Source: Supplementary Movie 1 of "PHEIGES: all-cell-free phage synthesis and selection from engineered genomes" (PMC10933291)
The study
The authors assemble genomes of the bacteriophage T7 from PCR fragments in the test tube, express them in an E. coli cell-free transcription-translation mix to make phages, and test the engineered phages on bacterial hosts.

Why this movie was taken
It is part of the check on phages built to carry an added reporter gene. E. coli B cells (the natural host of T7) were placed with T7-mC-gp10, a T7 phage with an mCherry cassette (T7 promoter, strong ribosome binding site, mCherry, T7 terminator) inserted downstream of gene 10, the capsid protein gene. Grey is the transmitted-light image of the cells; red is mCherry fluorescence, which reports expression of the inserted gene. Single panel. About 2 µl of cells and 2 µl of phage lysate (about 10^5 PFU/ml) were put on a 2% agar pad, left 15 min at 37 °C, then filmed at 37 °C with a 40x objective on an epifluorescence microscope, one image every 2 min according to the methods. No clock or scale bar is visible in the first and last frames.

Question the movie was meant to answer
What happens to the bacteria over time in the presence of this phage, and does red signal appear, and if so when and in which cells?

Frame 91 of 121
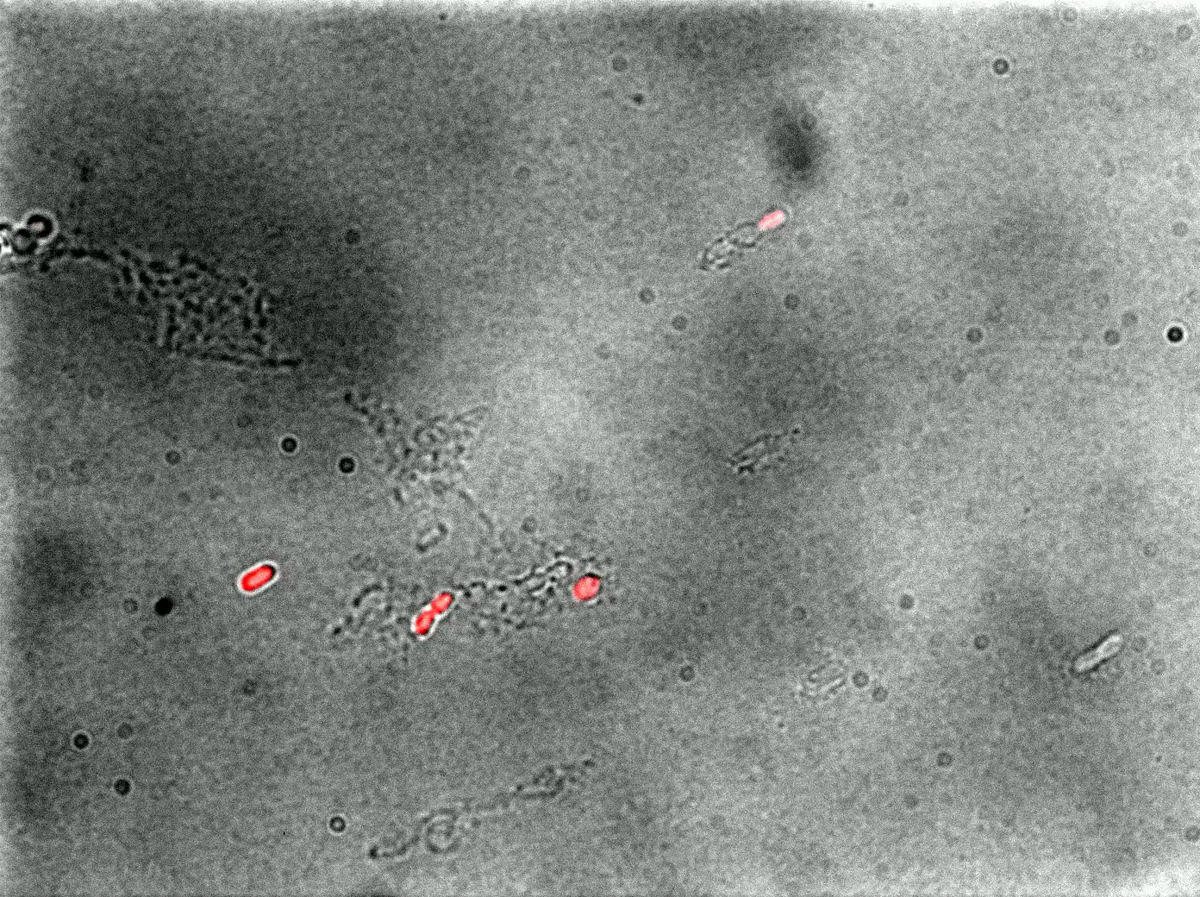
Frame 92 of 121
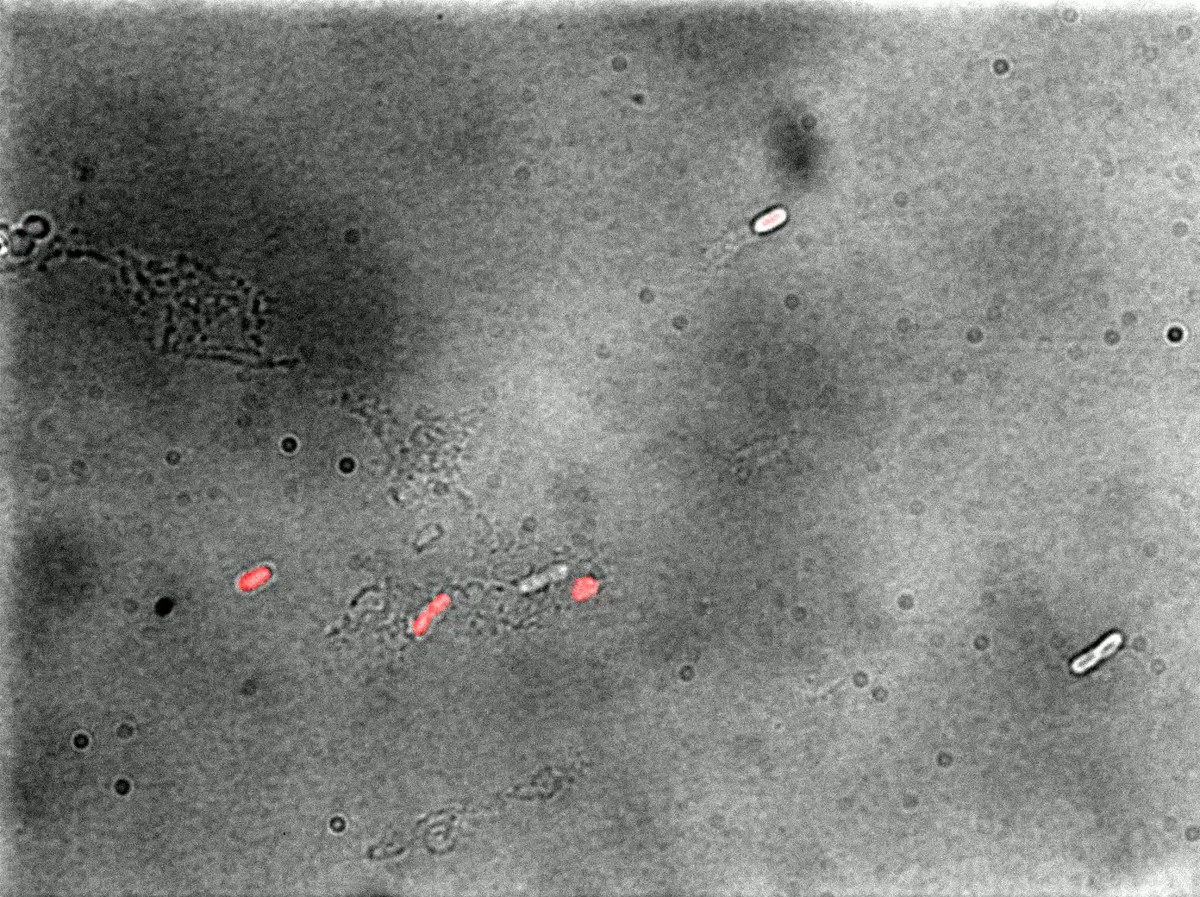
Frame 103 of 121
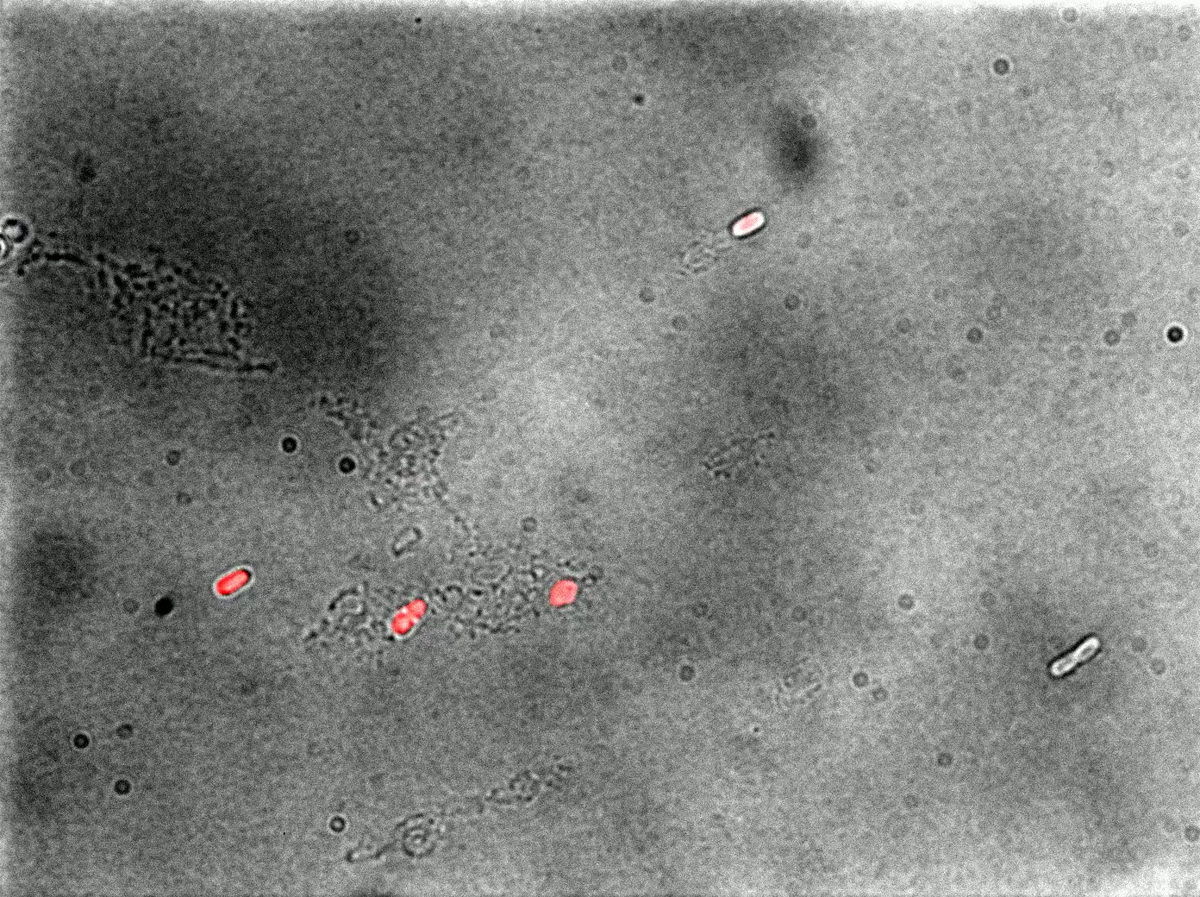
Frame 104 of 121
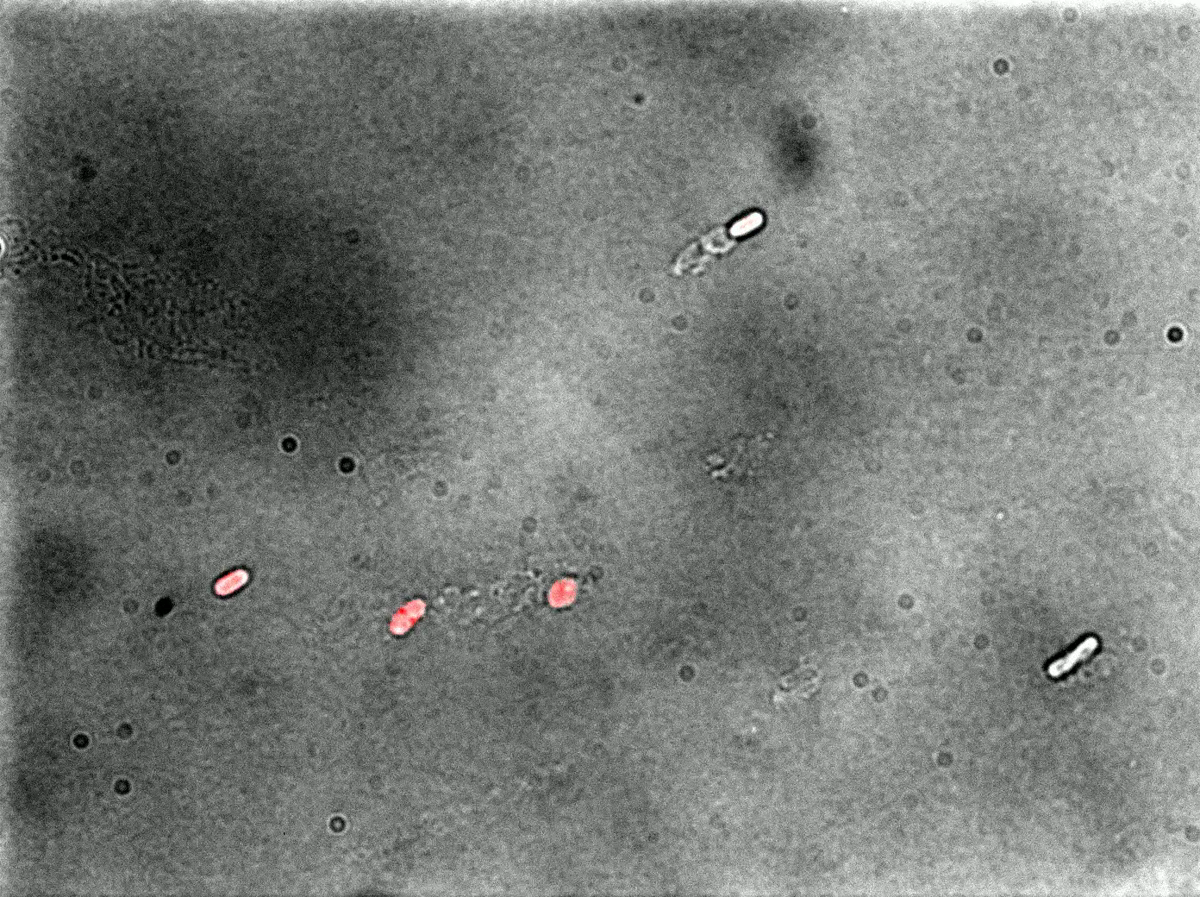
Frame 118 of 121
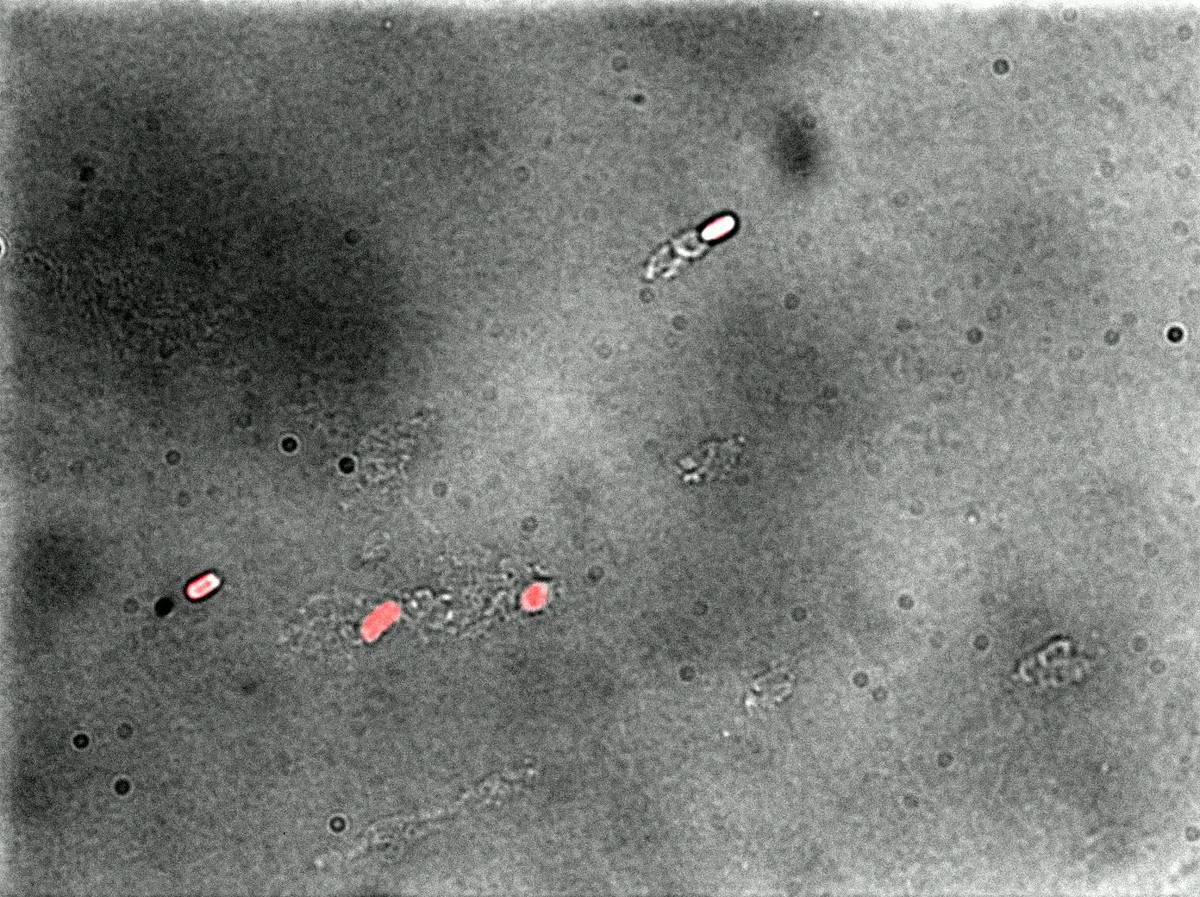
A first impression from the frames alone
The two halves of a pre-divisional cell, or two sisters, appear to merge into one mCherry-filled body without leaking. Seen: the two halves first show mCherry at slightly different times (upper about frame 54, lower about 56). They stay two-lobed with a waist to about frame 103, then become one broad, evenly labelled body by frames 105-107, which lasts to frame 121. Established: T7 endolysin cuts peptidoglycan, and septal wall is peptidoglycan. Inference: if the septum was already closed, this is sister-cell fusion as the dividing wall dissolves, with the merged membrane still holding protein. If it was open, a constricted cell simply relaxed. The offset onset weakly favours two compartments, but it is only about two frames and near the detection limit. The outcome differs from the usual burst and would give phage a double-sized host compartment.

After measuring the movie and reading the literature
A pinched, phage-infected bacterium suddenly loses its waist
One T7-infected bacterium that had stayed pinched in the middle for over two hours lost its waist within one two-minute frame and became a single broad body that kept its red protein; whether a half-divided cell relaxed or two closed sister cells fused could not be tested in this movie.

Stated first: this is one body, and the test that would separate fusion from relaxation, a membrane stain or photobleaching across the waist before merging, cannot be run on this movie.

Most E. coli B cells here burst after T7-mC-gp10 infection, but a few stay whole and fill with mCherry. One, in the central pack, is pinched in the middle from about frame 34 and stays so for some 70 frames. Three clearly constricted cells could be followed: this one lost its waist without bursting, and two burst while still waisted.

The merging is real. Focus changes between frames 103 and 104, and the red overlay clips where grey is bright, so the red outline cannot date it. At unchanged focus, frame 104 shows two notched lobes and frame 105 one outline. The waist-to-lobe ratio goes 0.26, 0.68, 0.78 over frames 104-106, while a constricted control cell stays at 0.77-0.79 and an isolated cell at 0.96. Later the body loses contrast and that mask reads 0.43-0.54, against the images and the red widths, which show no waist. Over frames 99-103 the lobes had widened and the body shortened from 51 to 43 pixels. Red does not fall at merging, but saturation hides small losses and the swollen body is not shown to be healthy.

The evidence offered for two compartments is weak. Both halves turn red at frame 55, although the upper has more pixels over threshold at 56-58, and they stay near equal (ratio 1.05, sd 0.10, drifting to 1.16 at 100-103). Two touching, separate cells nearby turn red four frames apart, so an offset could have been seen. Equality suits a shared cytoplasm, but sisters infected together could match too.

The simplest account is that a stalled, incompletely divided cell relaxed as its wall weakened. A neighbouring unpinched rod turned round and kept its mCherry. Rounding after peptidoglycan loss is known for lambda, the nearest result opened, and T7 gp0.4 inhibits FtsZ. That wall loss, endolysin or gp0.4 acted here is inference. Sister fusion remains possible at about one in six. What is left as new is a single example of a constricted cell losing its waist in one frame.

The source figures and passages opened, including Figs 2 and 6 and Supplementary Figs 8 and 10, do not describe it.

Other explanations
1. Fusion of two closed sister compartments as the septal wall dissolves, about 20%. For: two rounded, notched lobes until one frame before merging; waist of about 70 frames; wall loss alone would leave two touching spheres. Against: same onset frame and near-equal mCherry; fusion also needs inner membranes to join, which endolysin does not do by itself. T7 spanins could in principle (inference from lambda Rz/Rz1). Its own test, unequal red becoming equal, has no contrast to work with because the halves were near equal.
2. Focus or display artefact, about 5%. For: the red-mask waist jumps 11 to 21 px at the focus step 103-104, and saturation fills the red waist. Against: the waist loss is at 104-105, matched focus, while a constricted control cell keeps its waist in the same frames; it persists when focus shifts back.
3. One lobe lysed and the other took its place, or two bodies overlapping in projection, about 5%. For: single-plane imaging. Against: both halves keep equal red sums and the body stays about 43-50 px long.

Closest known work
NEAREST: PMC10865782 (opened by passages): lambda lysis; spanin-defective infections end as spheres bounded by intact outer membrane after peptidoglycan loss, and secreted endolysin makes the long axis shrink while the short axis widens. Same: rod losing shape without bursting. Differs: lambda, mutant or chimeric lysis genes, no merging of constricted halves in the passages read. Left as new: a single constricted cell, with an otherwise lytic T7 reporter phage, losing its waist within one frame while keeping mCherry.
PMC5295617 (opened): spanin-defective lambda gives stable spheres, and spanins can fuse bilayers; no dividing cells in the passages read.
PMC12642591 (opened): phage N4, cells contract and round, then burst.
PMC8365609 (opened): holin-deleted T7 delays lysis and swells cell ends; mutant phage, fixed cells.
PMC4944311 (opened): T7 gp0.4 and FtsZ; bears on a stalled waist only.
PMC8289217 (title and opening only): explosive lysis and blebbing.
Ten searches returned no paper on halves of a dividing phage-infected E. coli merging; that is a limited search.

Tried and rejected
Red-mask waist ratio (0.58 to 0.91 across 103-104): rejected for timing because it coincides with the focus step and red is clipped where grey is bright. Per-half mCherry as a two-compartment test: halves near equal, so no step that merging could erase. Green threshold at frames 100-103, rim-to-rim at 119-120 and the filled mask after 106 failed at low contrast or other focus and are not used. Repeat search: the right-edge constricted cell kept its waist and burst between 113 and 114, bright pixels falling 322 to 66 and 193 to 63 in its two halves; the constricted cell right of the pair became a waisted ghost across 60-61. In both, the halves went in the same sampled interval. The left arm of the V-shaped group became a rounded red body at 61 and was gone by 62, but a focus step at 60-61 and an unclear waist stop it counting.

